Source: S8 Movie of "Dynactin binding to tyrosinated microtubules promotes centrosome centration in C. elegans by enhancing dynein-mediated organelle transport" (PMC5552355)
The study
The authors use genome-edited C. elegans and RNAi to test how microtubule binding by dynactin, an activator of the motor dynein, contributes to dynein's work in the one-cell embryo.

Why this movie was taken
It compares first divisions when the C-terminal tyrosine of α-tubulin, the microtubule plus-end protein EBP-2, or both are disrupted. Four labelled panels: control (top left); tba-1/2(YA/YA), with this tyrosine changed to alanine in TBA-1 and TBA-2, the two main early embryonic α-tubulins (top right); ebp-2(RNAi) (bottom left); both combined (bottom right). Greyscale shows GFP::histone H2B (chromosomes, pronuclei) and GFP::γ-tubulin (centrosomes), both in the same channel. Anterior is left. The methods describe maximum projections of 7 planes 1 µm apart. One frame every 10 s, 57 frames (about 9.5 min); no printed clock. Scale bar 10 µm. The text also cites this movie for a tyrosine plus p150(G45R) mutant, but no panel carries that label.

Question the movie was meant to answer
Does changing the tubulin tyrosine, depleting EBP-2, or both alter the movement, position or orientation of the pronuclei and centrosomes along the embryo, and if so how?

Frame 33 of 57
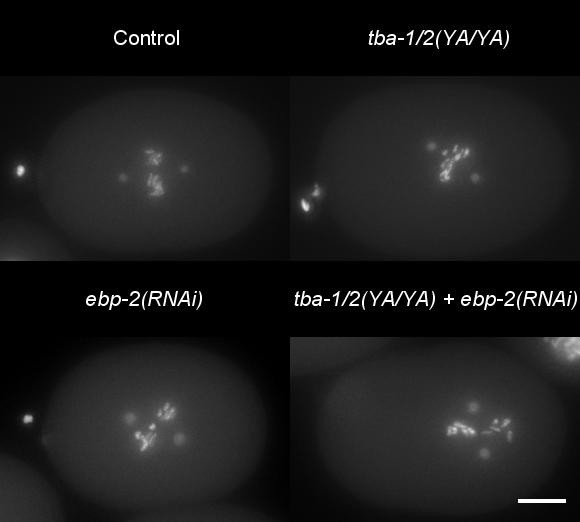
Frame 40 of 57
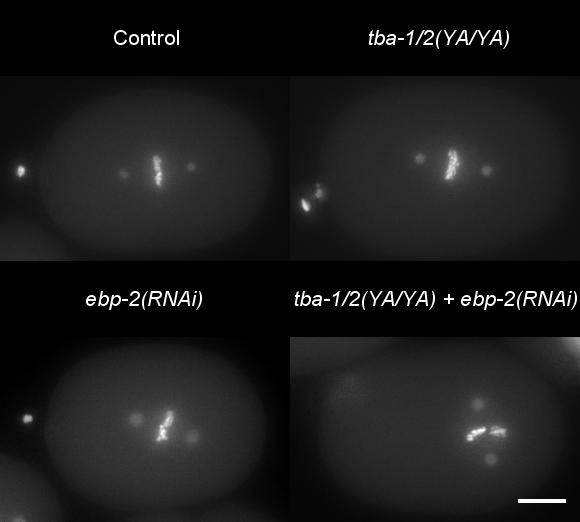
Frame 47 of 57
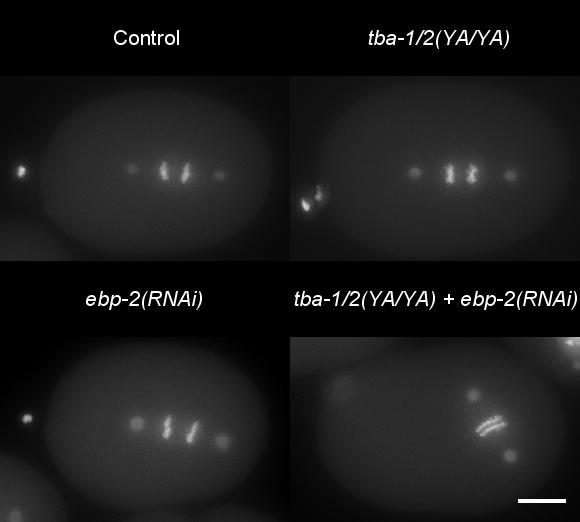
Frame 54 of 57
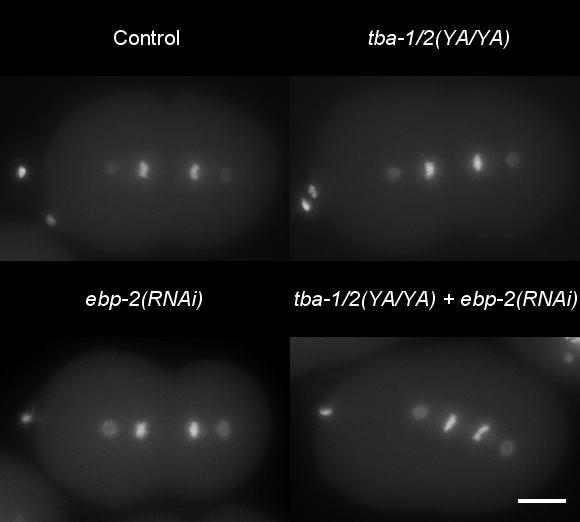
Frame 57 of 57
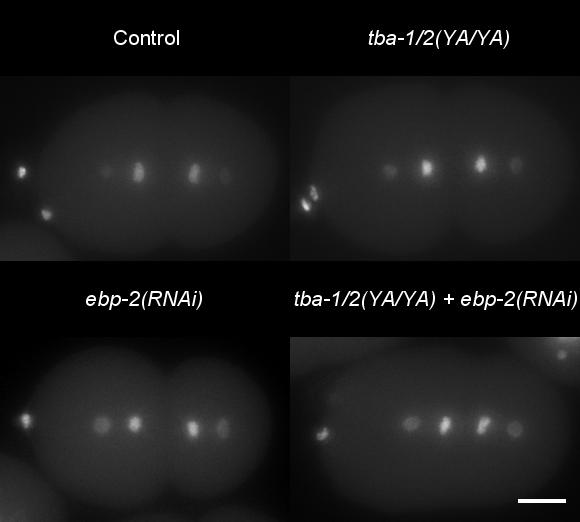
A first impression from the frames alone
Polar body sweeps along the anterior surface during anaphase, as if the cell or its cortex is turning inside the eggshell. Frames: in the double embryo the anterior polar body stays nearly in place until about frame 50. It then travels roughly 8 µm across the anterior edge by frame 57, while the spindle completes its alignment. In control a second body appears at the anterior flank around frame 49 and shifts only slightly. Established: the one-cell C. elegans cortex can rotate chirally around the long axis near anaphase and cytokinesis. Inference: the surface and perhaps the contents are turning in the double embryo. If so, part of the final apparent alignment (about 68 to 87°) could be an oblique spindle swinging into depth rather than true rotation within the image plane. The notes treat polar bodies only as landmarks. Against this reading, the projected pole-to-pole distance still grows over these frames.

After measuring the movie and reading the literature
Polar body slides at anaphase in control embryos too
A polar body slides about 8.5 micrometres round the front of the doubly perturbed worm embryo as it divides, but similar slides were tracked in 8 of the 11 embryos filmed, including all 3 unperturbed ones, and most of the spindle's straightening happened before the slide.

What cannot be shown comes first. These projections have no depth and no cortex marker, so surface rotation is inferred. A pure turn about the long axis predicts no anterior-posterior shift of a surface body, yet shifts of 2.5-4.8 µm occur in three embryos. That counts against the simplest form of the idea.

The observation stands. In the double embryo a blurred polar body sharpens and travels 8.5 µm between frames 50 and 57, while embryo edges and a neighbour move only a few pixels. It is not special to this embryo. A slide of 2.6 µm or more was tracked in 8 of 11 embryos over three movies, including 3 of 3 unperturbed ones; S6 wild type slides 9.9 µm. In two embryos the second body only enters or leaves view; in the YA embryo no slide was shown, because the tracker had switched between two lobes. In five embryos trackable before and after anaphase, movement was larger after in all five. Timing is loose: from about 90 s after chromosome separation to about the moment of separation, and some embryos show earlier motion.

The first reader's contrast with the control does not hold: the control's second body rises from out of focus, so its small projected shift says little about its motion in depth.

The best explanation, at about 65%, is the known rotation of the dividing zygote carrying the second polar body, which lies inside the permeability barrier, past the first, which lies in the eggshell matrix. Loose sliding of that body is the main rival, at about 30%.

The further suggestion, that spindle alignment is partly an oblique spindle swinging into depth, fails for the main turn in this embryo. The long-axis part of the pole-to-pole distance rose from 3.6-3.8 to 16.9 µm between frames 45 and 51, as the angle fell from 74° to 17°; the other three spindles gained only 4.6-6.9 µm. A turn about the long axis cannot do that, and it preceded the fast slide. Only the last stretch, 29° to 5° at frames 53-57, coincides with it, and there hidden depth remains possible because the projected spindle is about 2-3 µm shorter than the others.

The paper does not report polar-body motion (figures at). The result is ordinary. What is left is one embryo of a double condition in which the slide occurs. The original z-stacks would settle it.

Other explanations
1. The second polar body slides loosely under the permeability barrier, pushed by shape change or local flow, without whole-surface rotation. About 30%. For: anterior-posterior shifts up to 4.8 µm, variable onset, some earlier motion. Against: larger movement after anaphase in 5 of 5, and rotation at this stage is established.
2. An effect specific to the double perturbation. About 3%. Wild type in S6 slides 9.9 µm.
3. Stage drift or refocusing. About 2%. Edges move 4-5 px against 40 px; first bodies in other panels are nearly fixed. Refocusing does affect frames 8-9 and 16-17.
4. Depth swing causing the late apparent alignment. For the main turn (74° to 17°, f45-51) about 3%. For the last stretch (29° at f53 to 5° at f57), which does coincide with the slide, it cannot be told: at f57 the double spindle is 22.4 µm against 24.2-25.4 µm in the others, which leaves room for hidden depth. At f45 it is 13.3-13.5 µm against 15.0-17.8, so some initial tilt is also possible.

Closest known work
Nearest opened: PMC7394549 (passages), net-rotating cortical flow in dividing P0 and whole-cell rotation prior to P0 cytokinesis, citing Schonegg 2014. Same: stage and type of motion. Differs: cortical flow is measured, not polar bodies, and I saw none of these perturbations in the passages read.
PMC6803361 (passages): rotational cortical flow induced and scaled by compression, needing astral microtubule signals; says the spindle and whole embryo probably rotate. Differs: myosin marker.
PMC4269833 (passages): zygote counter-rotating flow, preceding the previously reported whole-cell rotation.
PMC5603424 (passages): first polar body in the extra-embryonic matrix, second inside the permeability barrier.
Not opened: Schonegg 2014, Singh and Pohl 2014, Bolková and Lanctôt 2016; not returned by my searches, known only through citing papers.
Left as new: only that a slide of this kind occurs in one embryo of this double condition.

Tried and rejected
Corrections to my first draft. (a) The 2.5 µm YA slide is withdrawn: at frames 52-57 two lobes are present together and the tracker switched between them. (b) 'Same lag in every genotype' is withdrawn: lags run from about 0 to 90 s. (c) Rotation lowered from 85% to 65% because anterior-posterior shifts oppose a pure long-axis turn. (d) 'Other spindles gain 4-6 µm' is now 4.6-6.9 µm over frames 45-51.
Also: automatic centrosome tracking lost poles and was replaced by outermost-blob pairs; tracking of the blurred double polar body before frame 47 is unreliable; the background test for a body left behind was negative or contaminated. Handedness not attempted: blur does not tell above from below.

